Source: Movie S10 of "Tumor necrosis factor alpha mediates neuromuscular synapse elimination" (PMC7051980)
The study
The authors ask what signals act between muscle cells and motor axons while the initially multiple axon inputs to a muscle fibre are reduced to one, using mice and cultures of motoneurons on muscle cells, with a focus on TNFα and caspase-3.

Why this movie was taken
It is the drug-treated condition of a "triplet" culture, in which two motoneurons (from E13.5 rat spinal cord) contact the same wild-type muscle cell (primary muscle culture). One motoneuron expresses ChR2-mCherry (red), a light-gated channel used to make it fire; the other expresses YFP (green). The muscle cell is unlabelled. The caspase-3 inhibitor DEVD (20 µM) is present during stimulation and imaging. Pulsed blue light (about 470 nm, 2 Hz, 5 ms pulses, 10 pulses per trial, 60 s interval) is applied to the soma of the ChR2 neuron, and distal regions of the two axons are filmed. Single merged two-colour panel; confocal maximum projections of z-stacks (1 µm steps), one every 10 min; 7 frames, so about 60 min if none were omitted. No clock or scale bar is visible in the frames seen.

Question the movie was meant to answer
With caspase-3 inhibited, how do the red and green axon endings behave over time while the red neuron is light-stimulated?

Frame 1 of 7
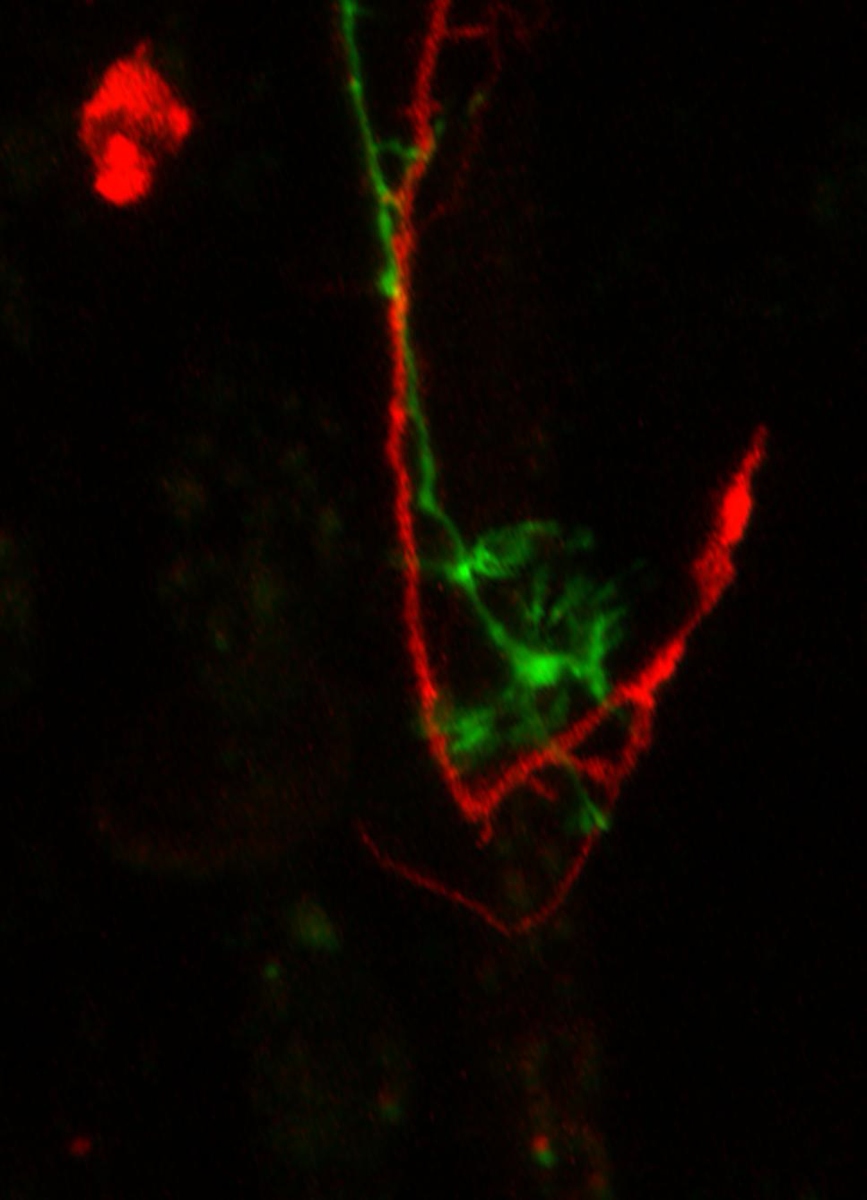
Two motor axons share one unlabelled muscle cell, a reduced version of the newborn neuromuscular junction, where several inputs converge on a fibre until all but one withdraw. In muscle, that loss is known to depend on activity: an axon that drives the fibre can destabilise less active neighbours, presumably through signals returned by the muscle. TNFα is one candidate here, and caspase-3 could be an effector, since in other neurons its local activity helps dismantle processes without killing the cell. Light will fire only the ChR2-mCherry motoneuron, leaving the YFP axon as the unstimulated competitor, while DEVD blocks caspase-3. If the enzyme is needed for withdrawal, the YFP ending should hold its ground.

At the start, both axons are continuous and run closely together before separating near their endings. The YFP axon opens into a broad, frilled arbor with fine finger-like protrusions, suggesting an expanded, probably motile terminal rather than a retracted bulb. The ChR2 axon bends sharply beneath it, sending out a thick branch with swellings and a thinner, longer one, and the two endings overlap in projection. Neither looks fragmented. Synapses and the muscle membrane are unmarked, so functional contact is inferred from the culture design; this frame is the baseline.

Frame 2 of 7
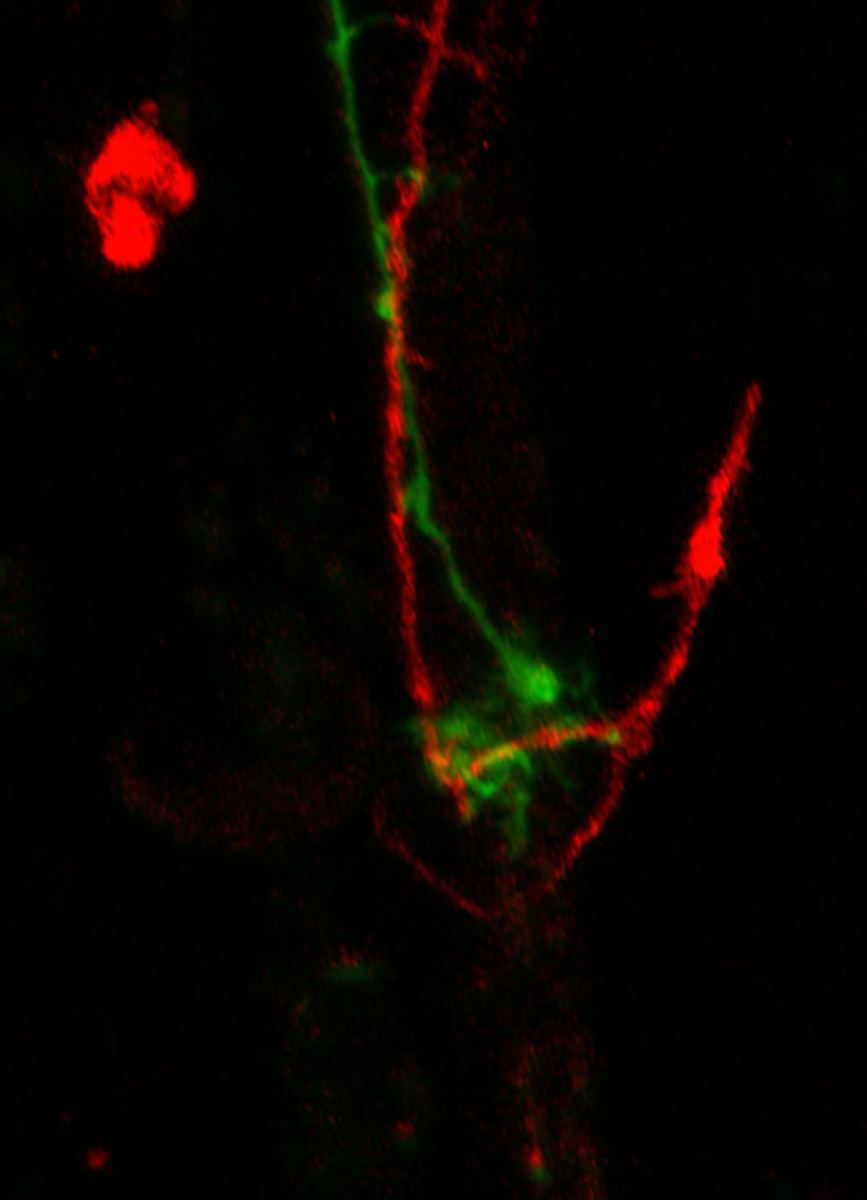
The YFP terminal is remodelling, with some net loss of membrane but no retreat of its main body. It has lost the frilled lobe nearest its axon shaft and most of the fan of fine protrusions on its far side, about a fifth of its visible arbor area, leaving a compact, rounded swelling with a ruffled veil beyond it. The veil's overlap with the bend and crossing branch of the ChR2 axon roughly doubles, although a projection cannot establish contact.

Losing this much membrane within one frame interval, about 10 min, while the shaft stays continuous and reaches about as far, fits turnover of actin-based lamellae and filopodia on a stable, probably microtubule-supported axon. This supports the earlier suggestion of a motile ending. The smaller arbor could still be an early step toward withdrawal, so one interval cannot show that DEVD protects it.

The driven ChR2 axon is growing at one end: its long branch lengthens by about a quarter, mostly beyond its swelling, while short twigs near the branch point disappear. Both endings are dynamic, and neither axon fragments.

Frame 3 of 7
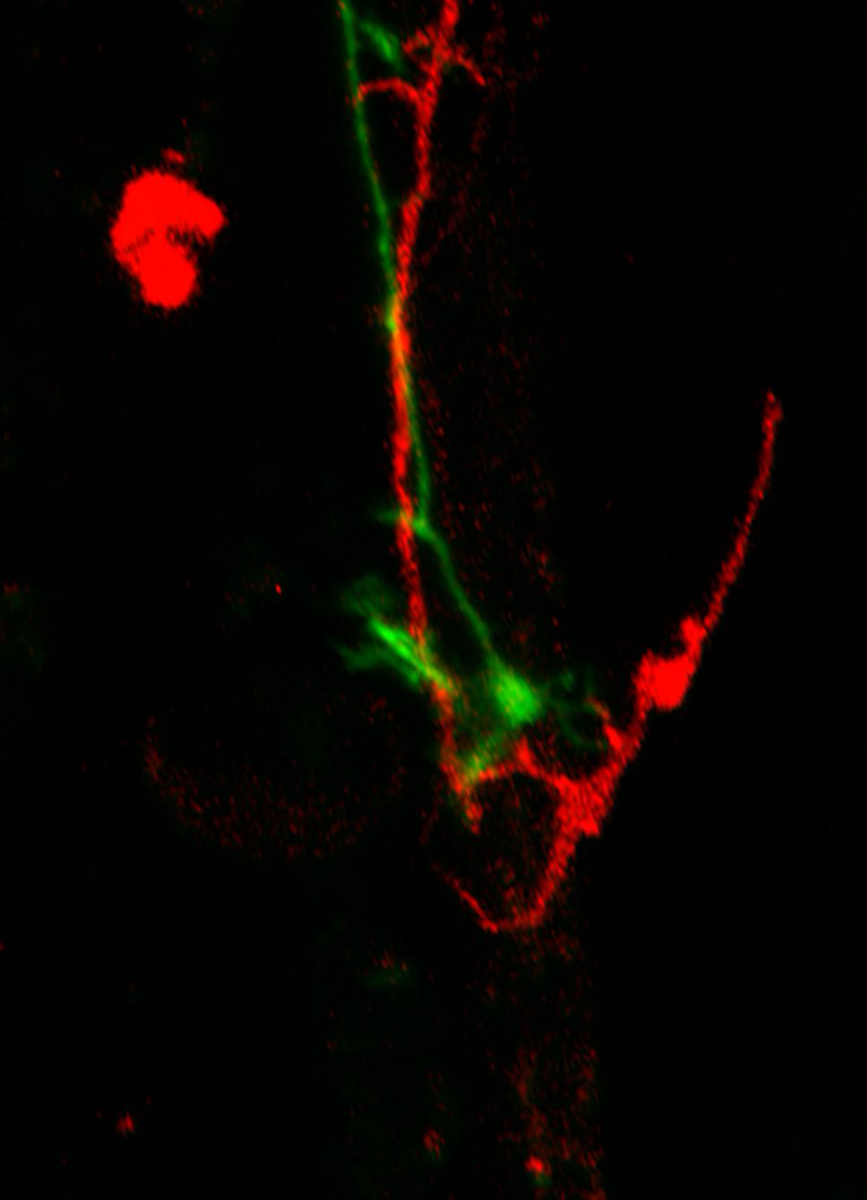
The YFP axon is redirecting its ending more than enlarging it, so the earlier shrinkage has not gone on to withdrawal but has not been made good either. Its rounded swelling has moved only slightly, toward the ChR2 axon, and its shaft remains continuous. The veil over the ChR2 bend has narrowed, but a bright, branched spray now reaches across the ChR2 axon to the other side, while fine looping processes extend toward the ChR2 side branch. Visible arbor area is still about a tenth lower than 10 min before. Loss in one place and extension in another fits local actin-driven exploration, and the shaft's side twigs also turn over. Whether DEVD permits this regrowth cannot be judged without the untreated condition.

The ChR2 axon is also redistributing material. The large swelling on its long branch now lies much nearer the branch point, while the tip stays extended and the intervening branch is thinner, probably from retrograde movement of cytoplasm or membrane, although one swelling could have dispersed as another formed. The branch point itself has moved toward the bend, shortening the crossing segment by nearly a third, perhaps under tension or by the daughter branches peeling apart. The lower branch thickens even as its fine end shortens.

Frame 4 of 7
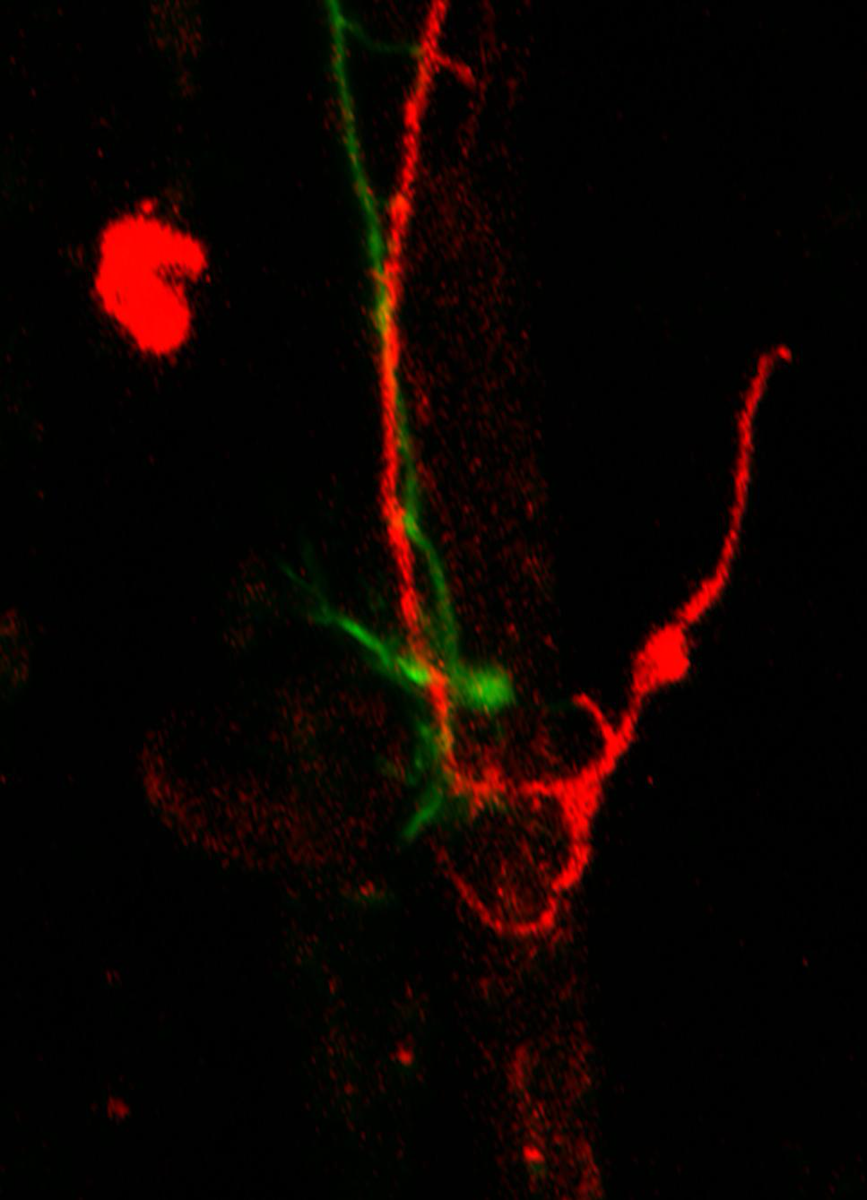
The YFP terminal is shifting its exploration rather than withdrawing. Its loops facing the ChR2 side branch have thinned to a single faint filament, which ends about at the tip of a short ChR2 twig pointing back toward it. The swelling is smaller and rounder and sits closer to the ChR2 axon, beside a shaft that now leads straight into the other processes. Across the ChR2 axon, the branched spray has consolidated into a longer process with a forked, fine tip, while the former veil follows the axon down to a short foot beside the bend. Selective stabilisation of some protrusions, probably by bundled actin and perhaps microtubule entry, could explain this. The rounder swelling might be a local retraction, but the longer process argues against loss of the whole ending.

The ChR2 axon remains intact too: its long branch tip advances modestly and hooks, its lower branch changes little, and its large swelling stays put. Upstream, its bridge toward the YFP shaft disappears, while a YFP twig now thinly spans the gap. Both axons therefore keep exploring, consistent with DEVD protection but not proof of it.

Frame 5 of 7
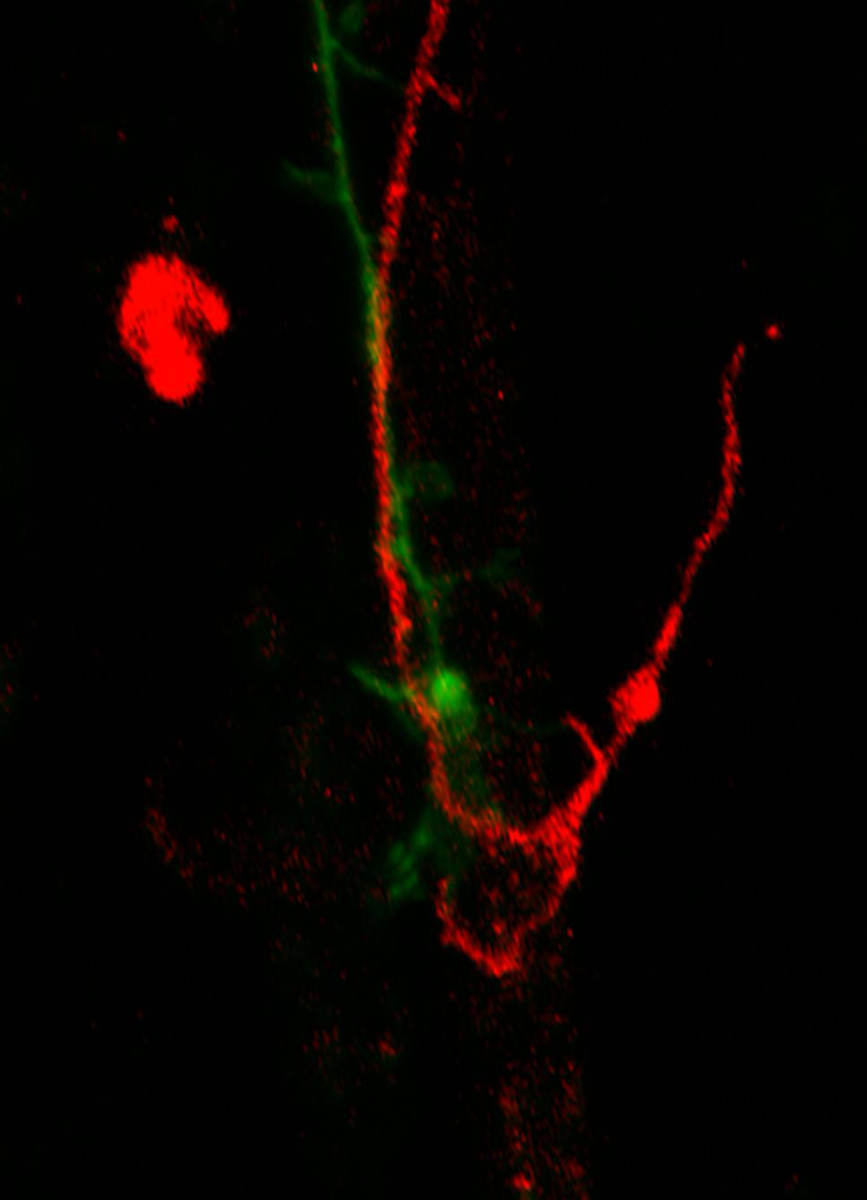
The YFP axon is now protruding along its shaft as well as its ending, while pulling back part of the ending. The process that had consolidated across the ChR2 axon has lost its forked tip and shortened to a stub, so the stabilisation proposed in the last note did not last. The swelling has shifted sideways into line with the shaft, bringing it closer to the ChR2 axon without retreating up the fibre; this looks more like realignment along the neighbouring axon than withdrawal. The foot beside the bend persists and becomes more lobed, a broad but faint veil spreads inside the bend, and the fine filament to the ChR2 side twig remains. Just above the ending, the shaft sprouts a rounded lamella and longer twigs. This probably reflects actin-driven interstitial protrusion, perhaps using membrane recovered from the ending. Overall it remains mixed remodelling, without loss of the terminal.

The ChR2 axon keeps its large swelling and both branches, and the end of its lower branch thickens. A bright spot lies beyond the long branch's tip, about where its hooked end had been; a connection too thin to resolve is as likely as a shed fragment, so it is not evidence of degeneration.

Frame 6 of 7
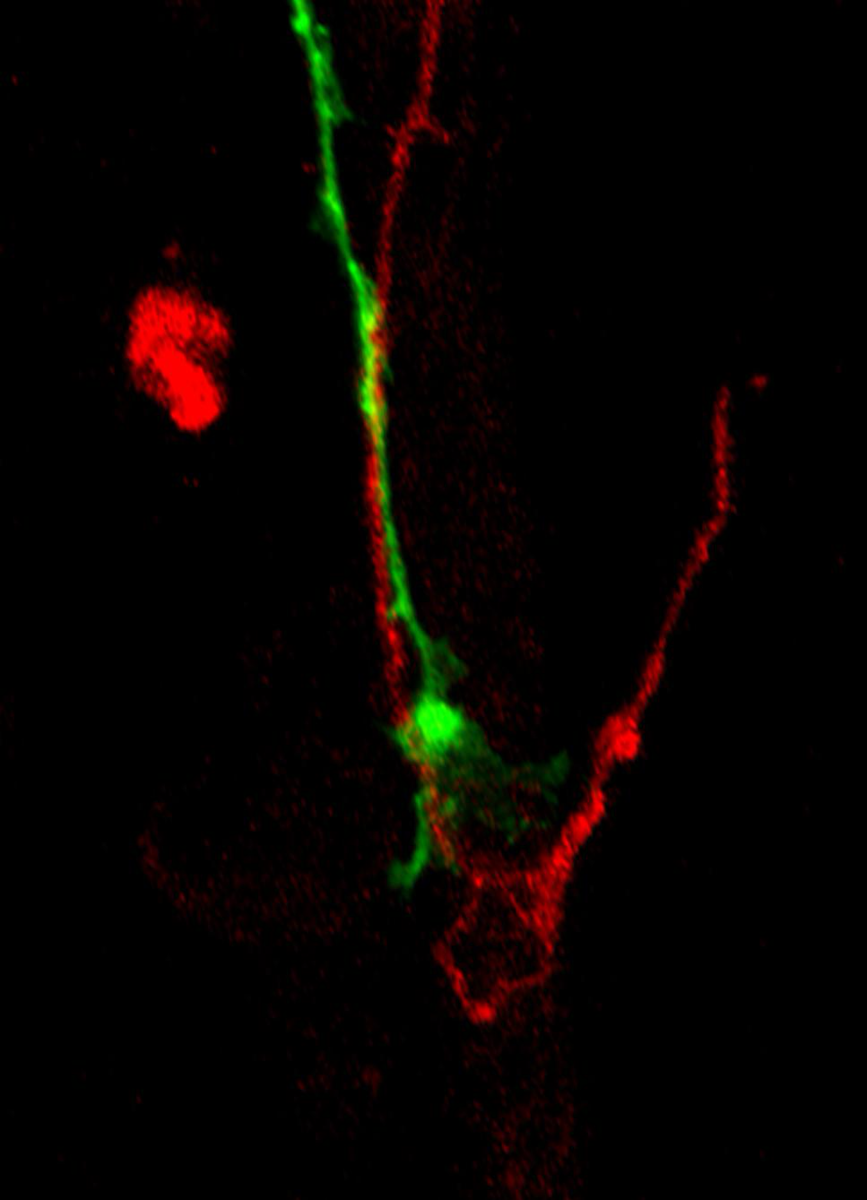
The YFP axon has swung its protrusive activity back to its ending, so the burst along the shaft was brief. The rounded lamella and long twigs have resorbed, leaving low ruffles, while a broad veil now spreads from the swelling across the inside of the ChR2 bend. The stub across the ChR2 axon has almost gone, and the foot has slimmed to one process. YFP is more than twice as bright along the shaft, probably from focus or acquisition, but the ending's total signal rises less, so the veil is not evidence of net growth; brightening cannot explain the lost twigs. Rapid lamellar turnover on a persistent shaft again suggests local actin remodelling rather than dismantling.

The ChR2 axon keeps its long and lower branches and its swelling, while its branch point moves closer still to the bend, shortening the crossing segment by about a third. A fine process now joins the bend to the end of the lower branch, closing a small loop. The side twig facing the YFP terminal has disappeared, probably by retraction although ChR2-mCherry is dimmer, and the veil now reaches toward that spot. After roughly 50 minutes the unstimulated ending persists, consistent with DEVD protection.

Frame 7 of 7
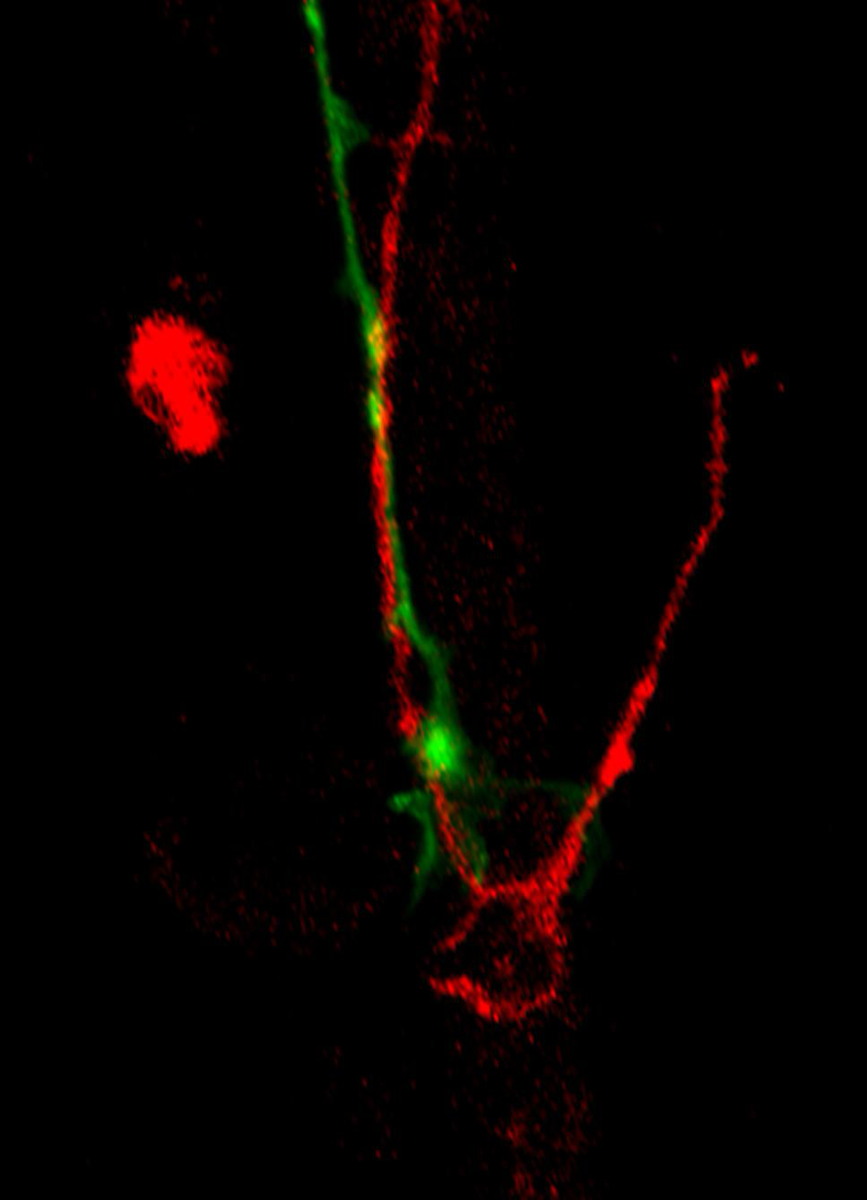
The YFP axon ends the hour still probing its competitor's territory. Its broad veil has resolved into narrower processes: one follows the ChR2 bend, while another spans the bend and crosses the ChR2 long branch, opening into a faint foot on its far side. YFP is dimmer, so thin veil may be missed, but that foot is new. Lamella collapse around surviving, probably actin-bundled ribs would explain this. The swelling stays on a continuous shaft, close beside the ChR2 axon, and a shaft lamella now faces a fine ChR2 twig upstream.

The ChR2 axon keeps both main branches. Its lower loop has opened as a connecting process retracted or thinned below detection, while the lower branch thickens and material spreads along the long branch near its swelling. The spot beyond the long branch shifts with its tip and a faint trace lies between them, so it is probably a tethered varicosity.

Through about 60 minutes, the YFP ending has reshaped repeatedly and shrunk to roughly half its starting area, yet its swelling has not retreated and neither main axon has fragmented. That fits caspase-3 being needed for activity-driven retraction, though attributing it to DEVD requires comparison with untreated stimulated cultures and more triplets.

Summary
Two motor axons share one muscle cell, and only the ChR2-mCherry axon is driven by light. From other work, activity in one input is thought to make the muscle destabilise less active inputs; caspase-3, inhibited here by DEVD, may help execute that loss. At 0 min the YFP axon ended in a broad, frilled arbor. Within about 10 min it condensed to a rounded swelling with a veil, then sent a spray across the ChR2 axon (20 min) that became a longer process (30 min). That process shrank to a stub by 40 min, while the shaft sprouted a lamella and twigs. By 50 min these had resorbed and a new veil spread from the swelling, resolving by 60 min into processes along and across the ChR2 branches. Meanwhile the swelling moved sideways until it lay beside the ChR2 axon. Actin turnover on a stable axon core probably explains the protrusions. The ChR2 axon kept both main branches; its long branch extended, mostly early, its swelling shifted toward the branch point by 20 min, and that branch point slid toward the bend, shortening the segment between them to about a third.

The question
With caspase-3 inhibited, both endings persist and remain motile for about 60 min. The unstimulated YFP ending keeps sending out new processes (frames 3, 6 and 7), but these do not restore the first arbor: its visible area falls to roughly half. Its swelling nevertheless ends about as far along the axon, relative to the ChR2 bend, as at the start. In the paper's triplet movie without stated inhibitor (Movie S7), described as showing YFP retraction under the same kind of stimulation, the YFP shaft becomes beaded and faint and its ending draws back; here the shaft stays continuous. The contrast favours protection by DEVD but compares single examples, with no unstimulated DEVD culture. Partial loss of the terminal cannot be excluded, acquisition brightness varies, and firing and transmission are not shown. An hour is also short: in mouse muscle, one input's complete withdrawal was seen between daily views (PMC3383738).

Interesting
First, YFP processes repeatedly follow or cross the ChR2 axon (all frames), and a fine filament ends about at the tip of a ChR2 twig in frames 4 and 5. The competitor may be an adhesive substrate, consistent with the swelling's sideways shift, or both axons may prefer the same muscle surface. The overlap is clear, contact uncertain. A faint haze that is probably the muscle cell underlies the bend, but the outer ChR2 long branch extends beyond it, so not every process need touch this cell. Membrane and postsynaptic receptor labels with three-dimensional imaging, or adhesion blockade, would test this.

Second, YFP protrusion appears just above the ending as its crossing process shortens (frame 5), then returns to the ending (frame 6). Shaft and terminal may share a limited supply of membrane or actin regulators. I have low confidence from one cycle, and brightness changes complicate it. Faster imaging with actin and membrane reporters could show whether the two are anticorrelated.

Third, the large ChR2 swelling appears near the branch point in frame 3, keeps its distance from it through frame 6, then spreads in frame 7. It could be transported cargo, or a stalled swelling caused by stimulation or light stress. The relocation is moderately certain, its cause unknown. Mitochondrial, vesicle and calcium reporters, with and without light, would separate these.

